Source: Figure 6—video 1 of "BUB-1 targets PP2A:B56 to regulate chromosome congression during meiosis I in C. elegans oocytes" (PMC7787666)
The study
The authors film fertilised oocytes dissected from C. elegans worms to ask what PP2A does in female meiosis I and how its B56 regulatory subunits, PPTR-1 and PPTR-2, are placed in the cell. One candidate is the kinase BUB-1, which has a putative B56-binding motif (LxxIxE) containing serine 283.

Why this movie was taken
To compare a wild-type oocyte (top row) with a BUB-1 S283A oocyte (bottom row, labelled S283A), in which serine 283 of endogenous BUB-1 is changed to alanine and cannot be phosphorylated. Columns: PPTR-1::GFP (grey), mCherry::histone marking chromosomes (grey), merge (GFP green, histone magenta). Spinning-disk confocal, maximum-intensity projections; GFP is despeckled and scaled equally in both rows, histone is not. The clock is in seconds relative to metaphase I (0 = last frame before chromosome separation is detected); it reads 0 to 200 s in the frames seen. Scale bar 10 µm.

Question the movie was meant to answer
Does changing serine 283 of BUB-1 affect where, when and how strongly PPTR-1::GFP is seen during meiosis I?

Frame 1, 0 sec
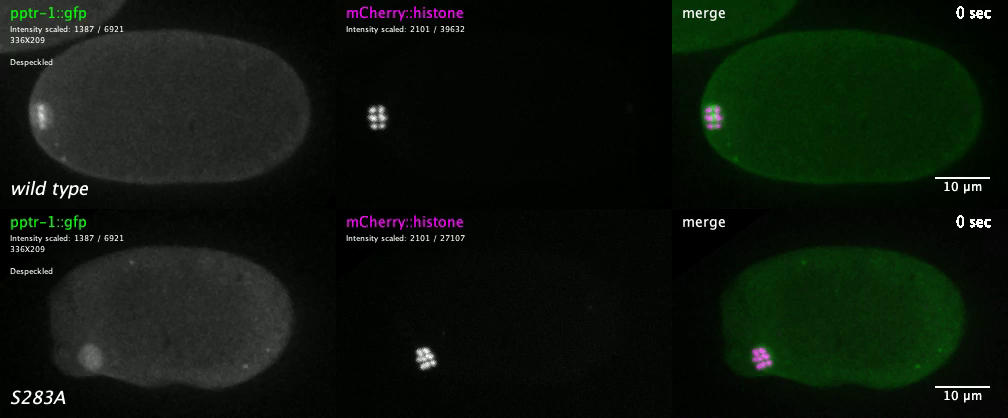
These are fertilised oocytes in female meiosis I, each with a small acentrosomal spindle near the cortex. *C. elegans* has six bivalents, whose homologues separate at anaphase I so that one set can leave in a polar body. From other work, BUB-1 sits on the cup-shaped kinetochores that surround each holocentric bivalent and in the ring complex between homologues. PP2A removes phosphates placed by kinases, and its B56 subunits carry it to partners by binding LxxIxE motifs. Phosphorylation inside such a motif usually strengthens B56 binding (PMC10970375), so S283A should weaken any BUB-1 docking site for PPTR-1 without removing BUB-1.

Both oocytes are staged as metaphase I. In wild type, histone marks two facing rows of half-bivalents that have not yet moved apart; in S283A the spindle is tilted, so its chromosomes overlap in a compact cluster and alignment is harder to judge. Wild-type PPTR-1 is concentrated in a narrow, beaded band between the rows, as expected for the midbivalent region, with a weaker haze around it. In S283A, PPTR-1 still enriches over the spindle region, but as a rounded patch without a clear band, peaking at under half the wild-type height above cytoplasm. At equal GFP scaling, this suggests that serine 283 supports the midbivalent pool, while the spindle-area pool needs it less. With one oocyte each, the tilted spindle and uneven outline of the mutant may be incidental, and tilt could blur a band but would not easily account for so large a drop.

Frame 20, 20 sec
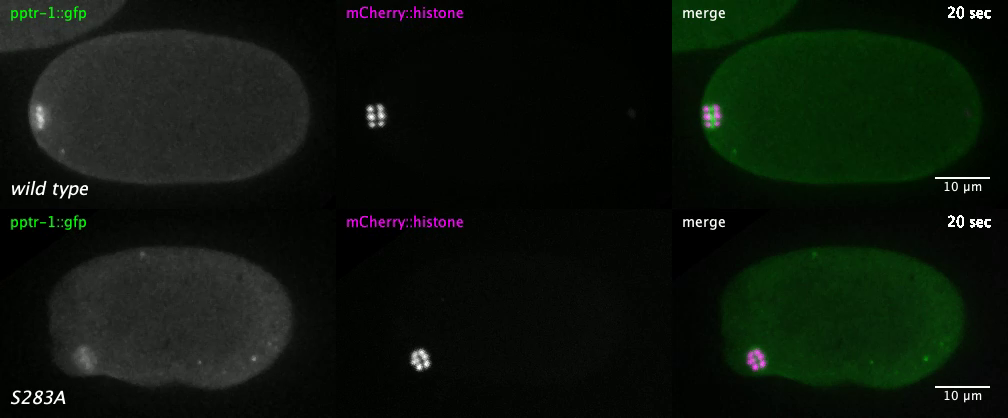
Both oocytes are entering anaphase I. Separase has presumably begun cutting the cohesin that holds homologues together, and the wild-type histone rows now have a slightly wider, clearer gap between them. PPTR-1 does not split with the chromosomes: its beaded band stays as bright as at metaphase and lies in that gap. This fits PPTR-1 being held by midbivalent material left between the homologues, where other work finds BUB-1 at early anaphase (PMC6679583), rather than by the chromatin itself. PP2A would then be in place to reverse kinase phosphorylation as the central spindle forms.

In S283A, the chromosomes take on a rounder arrangement with a central gap, consistent with early separation seen obliquely as the spindle turns. The rounded PPTR-1 patch shrinks, and a faint streak now stands out within it, roughly along the gap. Its peak is unchanged from metaphase and still less than half the wild-type height above cytoplasm. Losing phosphorylatable serine 283 therefore seems to weaken central loading strongly rather than abolish it, while not visibly blocking the onset of separation. The new angle of the spindle may also have brought the streak into view.

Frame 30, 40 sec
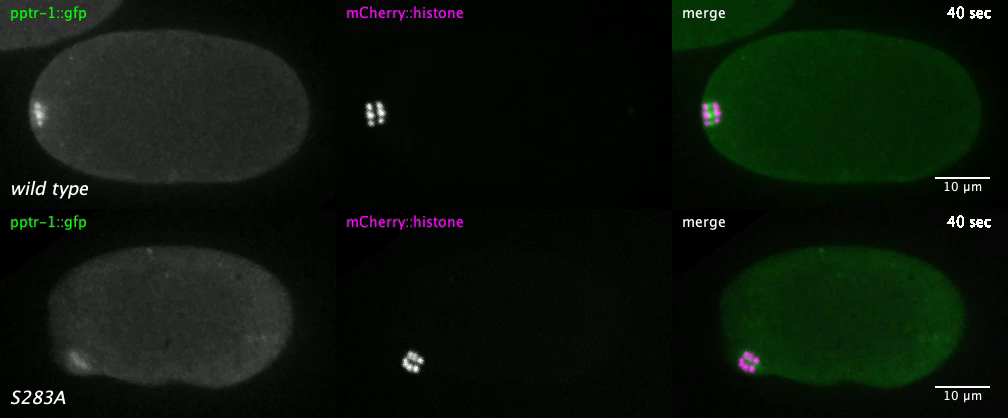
Both oocytes are in early anaphase I, with the homologue sets parting only slightly, to just under 2 µm in wild type. The two wild-type histone rows stay close and parallel to the cortex. PPTR-1 remains between them at its metaphase peak brightness, but its band is resolving into separate foci and the surrounding haze is retreating. The anchored pool is therefore being held while the more loosely placed spindle pool declines. Other work finds that the midbivalent rings stretch into rods that keep BUB-1 at this stage (PMC6679583), which the foci could mark.

The S283A spindle has shifted about 1.5 µm toward the cortex and turned by about 35°, so its chromosomes now read as two rows with a gap between them. In other work, the spindle shortens and then rotates to stand perpendicular to the cortex during anaphase A (PMC10775986); that probably explains this turn. PPTR-1 forms a clearer streak along this gap, within a weak, shrinking haze, at well under half the wild-type height above cytoplasm. Without phosphorylatable serine 283, the central pool thus looks strongly reduced rather than absent. Weaker binding to the unphosphorylated BUB-1 motif, or another docking partner, could hold the remainder, and separation is still proceeding.

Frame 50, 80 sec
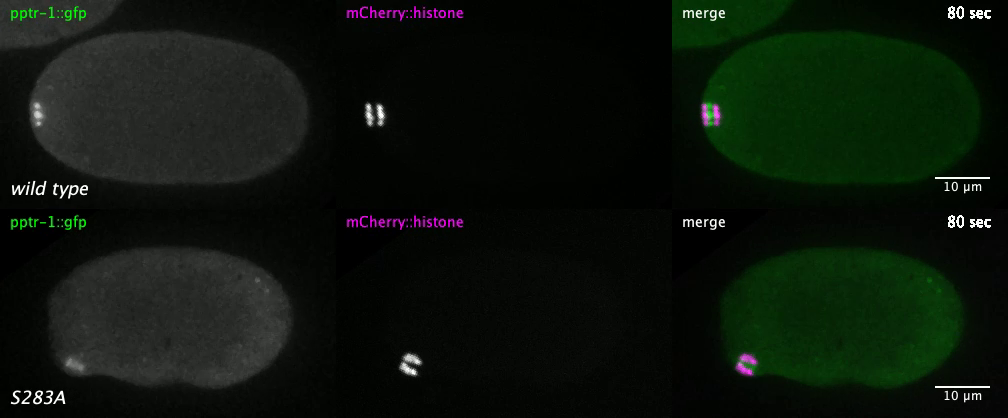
Both oocytes move further into anaphase I, slowly: the homologue sets are now clearly separate, though only about 2 µm apart in each. Within each set the chromosomes merge into smoother bars, probably because they pack closer together as the spindle remodels. Wild-type PPTR-1 stays between the sets as three distinct foci, nearly as bright at their peak as the metaphase band, while the surrounding haze keeps shrinking. The central pool therefore outlasts the diffuse spindle pool.

The S283A oocyte also forms two parallel bars, and it too has lost its diffuse spindle pool: by 60 s the PPTR-1 signal summed over the spindle was about half its metaphase value. The streak in the gap has since brightened slightly and become a compact patch, still about half the wild-type height above cytoplasm and less beaded. Phosphorylatable serine 283 thus seems to matter more for how much PPTR-1 gathers at the centre than for whether any does. The remainder could bind the unphosphorylated BUB-1 motif weakly or dock on other partners as the central spindle assembles, although a more side-on spindle would also sharpen the patch.

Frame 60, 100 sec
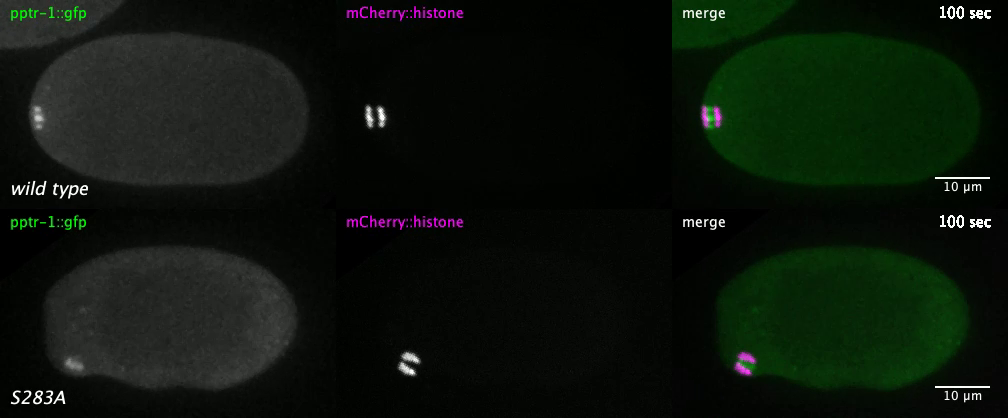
Anaphase I continues slowly in both oocytes, with the homologue sets still parallel and only about 0.2 µm farther apart than at 80 s. In *C. elegans* oocytes, other work shows that microtubules assembling between the sets push them apart (PMC5684144), so the central region holding PPTR-1 is probably still being rebuilt from midbivalent material into a central spindle.

Wild-type PPTR-1 remains in that gap as a short row of about three foci, roughly a tenth dimmer than before. The cytoplasmic signal stays level, which argues against bleaching and for gradual release of an otherwise anchored pool. The S283A patch instead brightens a little more, so residual recruitment is still building as wild type begins to decline. The wild-type foci remain clearly brighter, so the two oocytes still differ mainly in amount, while separation looks similar.

The mutant's cortex near the spindle also bulges outward and its scattered cytoplasmic puncta shift, probably through cortical contraction or cytoplasmic flow; nothing links this to serine 283.

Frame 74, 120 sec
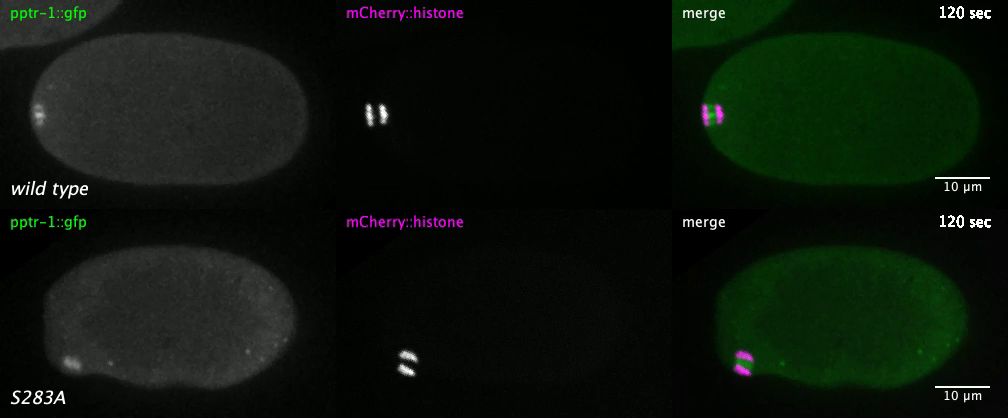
Anaphase I continues: the homologue sets move to about 2.6 µm apart in both oocytes, while wild-type PPTR-1 begins to lose its central enrichment in earnest. The mean signal between the sets is now about a third lower than at 40 s, and the three foci blur, with the middle one still bright and the outer two merging into a haze. Part of the anchored PP2A-B56 is probably being released as midbivalent material is dismantled. Other work finds that BUB-1 also becomes diffuse and leaves this region as anaphase advances (PMC6679583), which would remove a docking site. Bleaching alone fits poorly, because the cytoplasmic signal does not fall and the foci lose definition.

S283A keeps its patch at the level it reached at 100 s, slightly broader between the sets. Wild type is still somewhat brighter, but the two oocytes are converging: the difference is largest at metaphase and early anaphase, as expected if serine 283 mainly supports an early, BUB-1-dependent pool.

Small PPTR-1 puncta become clearer near the mutant's cortex, as they also were at 20 s; their identity is unknown.

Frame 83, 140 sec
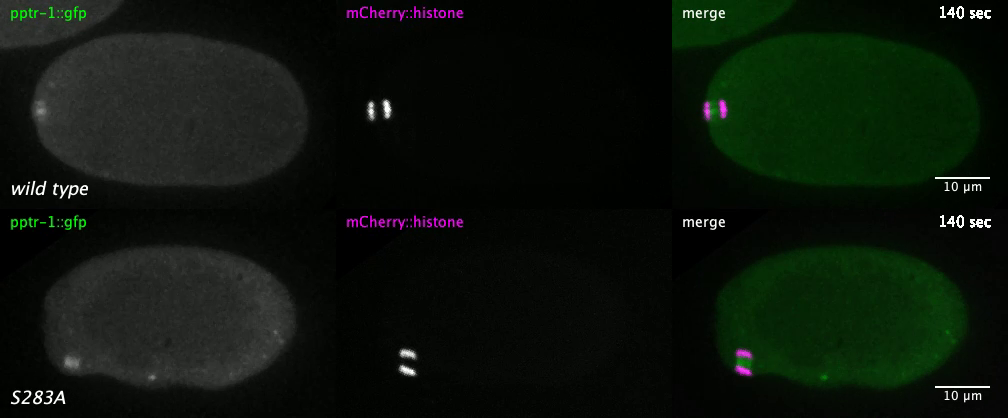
Anaphase I elongation continues in both oocytes, with the homologue sets now about 3 µm apart. In each, the set nearest the cortex hardly shifts while the inner set moves away from it. That is what one would expect if the central spindle lengthens between the sets with its outer end held near the cortex, although no microtubules are labelled here. The wild-type sets become shorter and more compact, and the cortex beside its spindle starts to draw back, by about half a micrometre.

Wild-type PPTR-1 falls sharply, to a faint haze with one or two weak spots between the sets, so the decline seen at 120 s persists rather than being a brief dip. S283A retains a broad, fairly even patch filling the gap, now about equal to wild type. The early deficit has therefore disappeared, mainly because wild type lost its midbivalent pool and partly because the mutant patch built up until 100 s. What holds this remainder is not shown. In a companion recording of an oocyte with the motif's core residues changed (L282A,V285A), the signal between sets at similar separations stays far closer to cytoplasmic level, so weak binding to the unphosphorylated motif is at least as plausible as another partner. Slightly later staging or a different spindle angle could exaggerate the mutant patch.

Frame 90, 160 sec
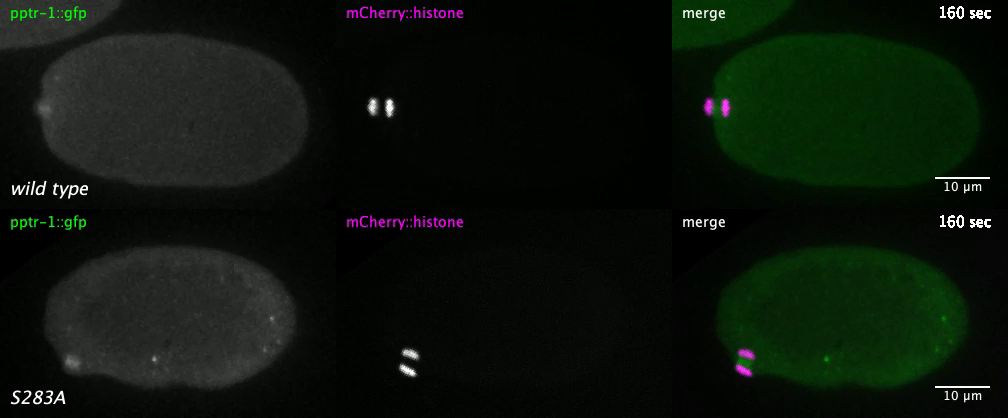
Both oocytes seem to be starting to extrude the first polar body. In wild type, the cortex around the spindle flattens and draws back by a further 1 µm or so while the outer homologue set stays put, so that set now sits in a small bulge beyond the oocyte's main outline. The gap between sets stays near 3 µm, so here the cortex moves more than the chromosomes. In other work on *C. elegans* oocytes, extrusion is bleb-like: actomyosin weakens locally inside the contractile ring and the membrane there pockets out (PMC7571700). That probably explains this, but no membrane or actin marker confirms it. The S283A cortex also recedes by about 1.5 µm beside its spindle, leaving the outer set at a projecting corner.

Wild-type PPTR-1 is now a short, smooth, focus-free patch at the base of the bulge, with only about a quarter of its early-anaphase enrichment left between the sets. The S283A patch persists and also dims, but is now plainly the brighter of the two, so the residual pool declines later in the mutant than the midbivalent pool does in wild type. The wild-type chromosome sets become shorter and rounder, probably by packing more closely.

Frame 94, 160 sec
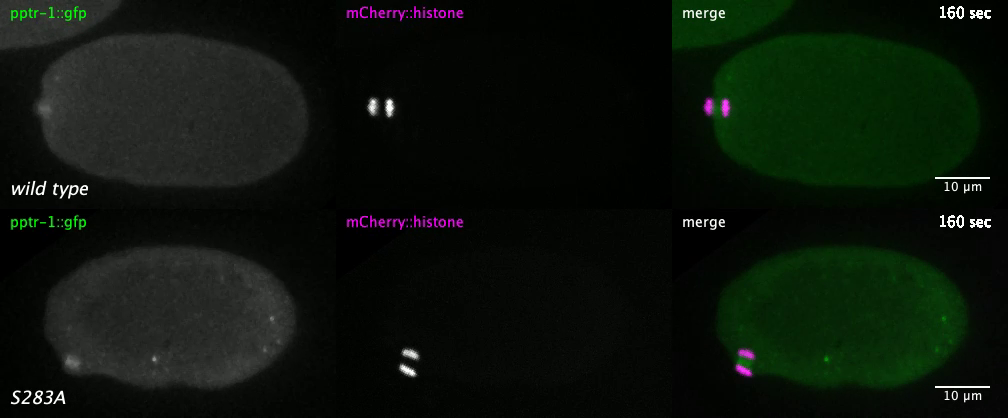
Neither oocyte visibly changes here: the clock still reads 160 s, so this is the same recorded moment and says nothing about whether anaphase or polar body extrusion has paused. The homologue sets remain about 3 µm apart, with the outer wild-type set still beyond the oocyte's main outline.

PPTR-1 likewise keeps its focus-free patch at the base of the wild-type bulge and its brighter patch between the S283A sets. The reading from the last note therefore stands: the bright wild-type midbivalent pool has largely gone, and the residue is now stronger in the mutant. Whether that residue disperses or stays with the central spindle needs a later time point.

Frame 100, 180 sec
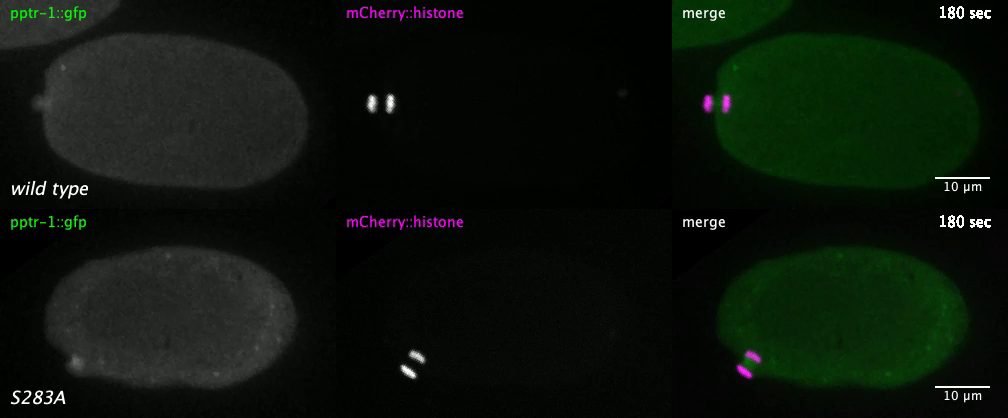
Polar body extrusion advances in both oocytes. The outer wild-type homologue set now lies clearly outside the main outline, and the inner set sits just inside it. The sets part only slightly, to about 3.3 µm, at much the same slow pace as through earlier anaphase.

The S283A spindle turns by about 20° and points out through its own small bulge, with its sets reaching a similar separation. It swings about its outer end: the outer set stays nearly still while the inner set moves more than 1 µm. The cortex on one side of the spindle draws back further and the indentation on the other smooths out, so cortical contraction and flow probably carry the inner end round. Losing serine 283 does not visibly block extrusion at this stage.

PPTR-1 is now only a dim haze in the neck of the wild-type bulge, barely above the neighbouring cytoplasm, while S283A keeps a small patch between its sets at nearly twice the neighbouring level. That patch stays with the spindle midzone as it swings, so it is probably anchored there.

A faint histone spot is visible again at the wild-type oocyte's far end, where it had been seen until 60 s, and a weaker one appears at the mutant's far end. They are probably sperm chromatin drifting in and out of the imaged planes.

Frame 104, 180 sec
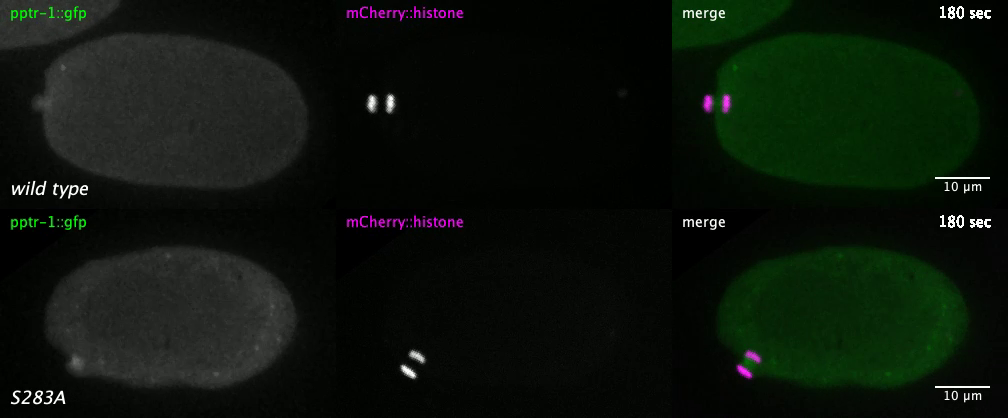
Neither oocyte changes here: the clock still reads 180 s, so this is the same recorded moment and cannot show whether anaphase movement or polar body extrusion has slowed. In wild type, the outer homologue set remains outside the main outline with the inner set just within it, and the S283A spindle still points out through its own small bulge.

PPTR-1 likewise stays a dim haze in the neck of the wild-type bulge and a clearer small patch between the S283A sets, so the reading from the last note stands: the bright early pool has largely gone, and a midzone residue is convincing only in the mutant. The faint histone spots at the far ends also stay in place, but as a repeat of one time point this adds no support for their being sperm chromatin. Whether the PPTR-1 residue leaves with the polar body, stays in the oocyte or disperses needs a later time point.

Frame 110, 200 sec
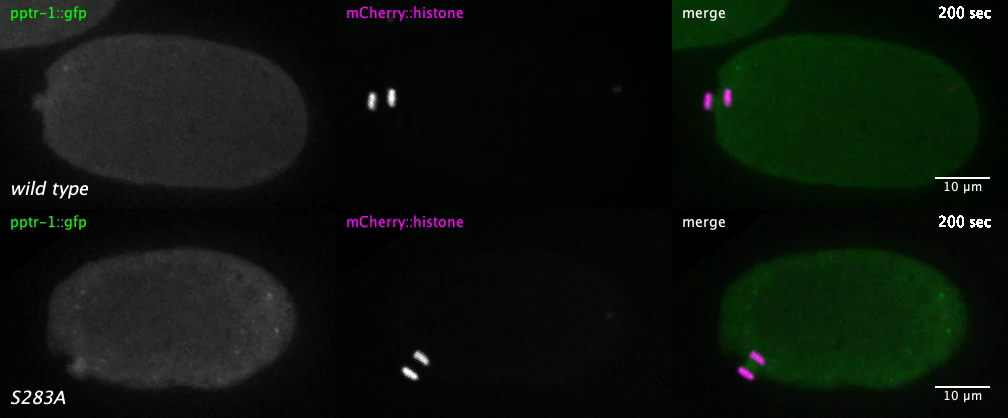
Late anaphase I continues slowly as both oocytes push out the first polar body. The homologue sets part to about 3.6 µm. The inner wild-type set moves about 1 µm, mostly sideways along the cortex, while the outer one stays in its bulge, so the spindle axis tilts by about 10°. The S283A sets reach a similar distance, so serine 283 still shows no obvious role in elongation.

Wild-type PPTR-1 between the sets has fallen almost to the level of the neighbouring cytoplasm, so the dim haze in the bulge may simply be cytoplasm filling it. S283A keeps a fainter, more diffuse patch between its sets, about half again as bright as the cytoplasm beside it. This fits a residual pool that leaves later than the wild-type midbivalent pool, although slightly later staging in wild type could also explain the difference.

The wild-type histone spot shifts about 1 µm, and the one at the mutant's far end becomes clearer and shifts about 3 µm. Their position opposite the spindle in both oocytes strengthens the reading as sperm chromatin, probably carried by cytoplasmic flow.

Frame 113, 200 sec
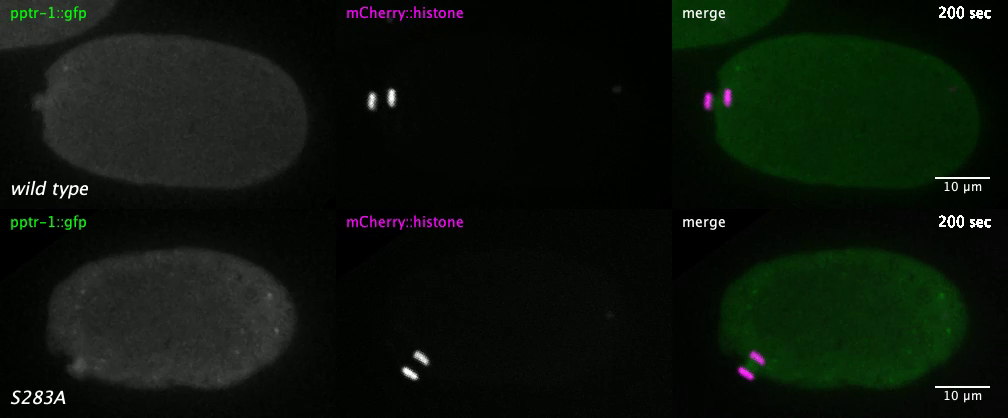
Neither oocyte visibly changes: the clock still reads 200 s, so this is the same recorded moment and does not show that anaphase or polar body extrusion has stopped. The homologue sets stay about 3.6 µm apart, with the outer set in its bulge. Extrusion is still unfinished, so the movie cannot show whether losing serine 283 affects polar body release.

PPTR-1 remains close to cytoplasmic level in the wild-type bulge and a faint patch between the S283A sets. Across the movie, the clearest difference is therefore early: wild type holds a bright midbivalent band through early anaphase and then loses most of it, whereas S283A gathers only a weak central pool that builds until about 100 s and fades later. This fits phosphorylated serine 283 strengthening B56 docking on BUB-1, with weak binding to the unphosphorylated motif or other partners holding the rest. Because BUB-1 is not labelled and there is one oocyte of each genotype, reduced BUB-1 or oocyte-to-oocyte variation remains possible.

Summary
PP2A reverses kinase phosphorylation, and its B56 subunit PPTR-1 carries it to docking partners such as, putatively, BUB-1. At metaphase I (0 s), wild-type PPTR-1 forms a bright, beaded band between the homologue rows, whereas S283A shows a dimmer, rounded patch over the spindle. As homologues part slowly (20–100 s), the surrounding haze shrinks in both oocytes. Wild-type PPTR-1 stays between the sets as foci, holding its peak until 60–80 s instead of travelling with the chromosomes, which fits anchoring on midbivalent material. In S283A a weak streak emerges in the same gap from 20 s as the spindle turns, and builds into a patch that is strongest around 100–120 s. Wild-type foci dim from 100 s, blur at 120 s and are gone by 160 s, probably as docking material is dismantled; the S283A patch declines from about 140 s. The wild-type cortex begins to draw back at 140 s, and by 160 s both oocytes are starting polar body extrusion. By 200 s the sets are about 3.6 µm apart in both, and extrusion is unfinished.

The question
Largely yes, for this pair of oocytes. Where: both place PPTR-1 at the spindle and then between the homologue sets, but S283A lacks the bright beaded midbivalent band. How strongly: at equal GFP scaling, its peak above cytoplasm is less than half of wild type at 0–60 s and still lower at 120 s. When: wild type is high from metaphase and fades from 100 s; the mutant pool builds late, equals wild type at 140 s and exceeds it from 160 s. This fits serine 283 supporting a strong early pool. One oocyte per genotype, different spindle angles and unlabelled BUB-1 leave variation or reduced BUB-1 possible. Alanine also cannot prove that phosphorylation itself is needed.

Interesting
1. PPTR-1 puncta lie near the S283A cortex throughout and are plainer than in wild type here. A wild-type oocyte in a companion recording of the same marker has at least as many, so this probably reflects oocyte-to-oocyte variation rather than the mutation. PP2A with PPTR-1 or PPTR-2 acts on MEG proteins of P granules in embryos (PMC4296509), so they could be P granules. Identity is very uncertain. Test: co-image PGL-1 or MEG-3 and count puncta in many oocytes.

2. The S283A oocyte keeps, and slowly builds, a central PPTR-1 pool (from 40 to 100 s). In a companion recording with the motif's core residues changed (L282A,V285A), the signal between sets at similar separation is only about 1.5 times cytoplasm, against nearly 3 times here. The unphosphorylated motif may therefore still bind B56 weakly, so the residue need not mean another partner. Confidence is moderate to low: one oocyte each, recorded separately. Test: image both mutants side by side in many oocytes, with BUB-1 labelled, and measure B56 binding to the peptides.

3. The inner homologue set does most of the moving while the outer stays near the cortex (clearest from 80 to 140 s, when the mutant's inner set moves over 1 µm and its outer set about 0.2 µm). The central spindle, which other work shows is needed for separation (PMC5684144), may push against a cortically held end. Confidence is moderate, because the cortex also moves. Test: mark tubulin and membrane, and ask whether both sets move equally in spindles detached from the cortex.

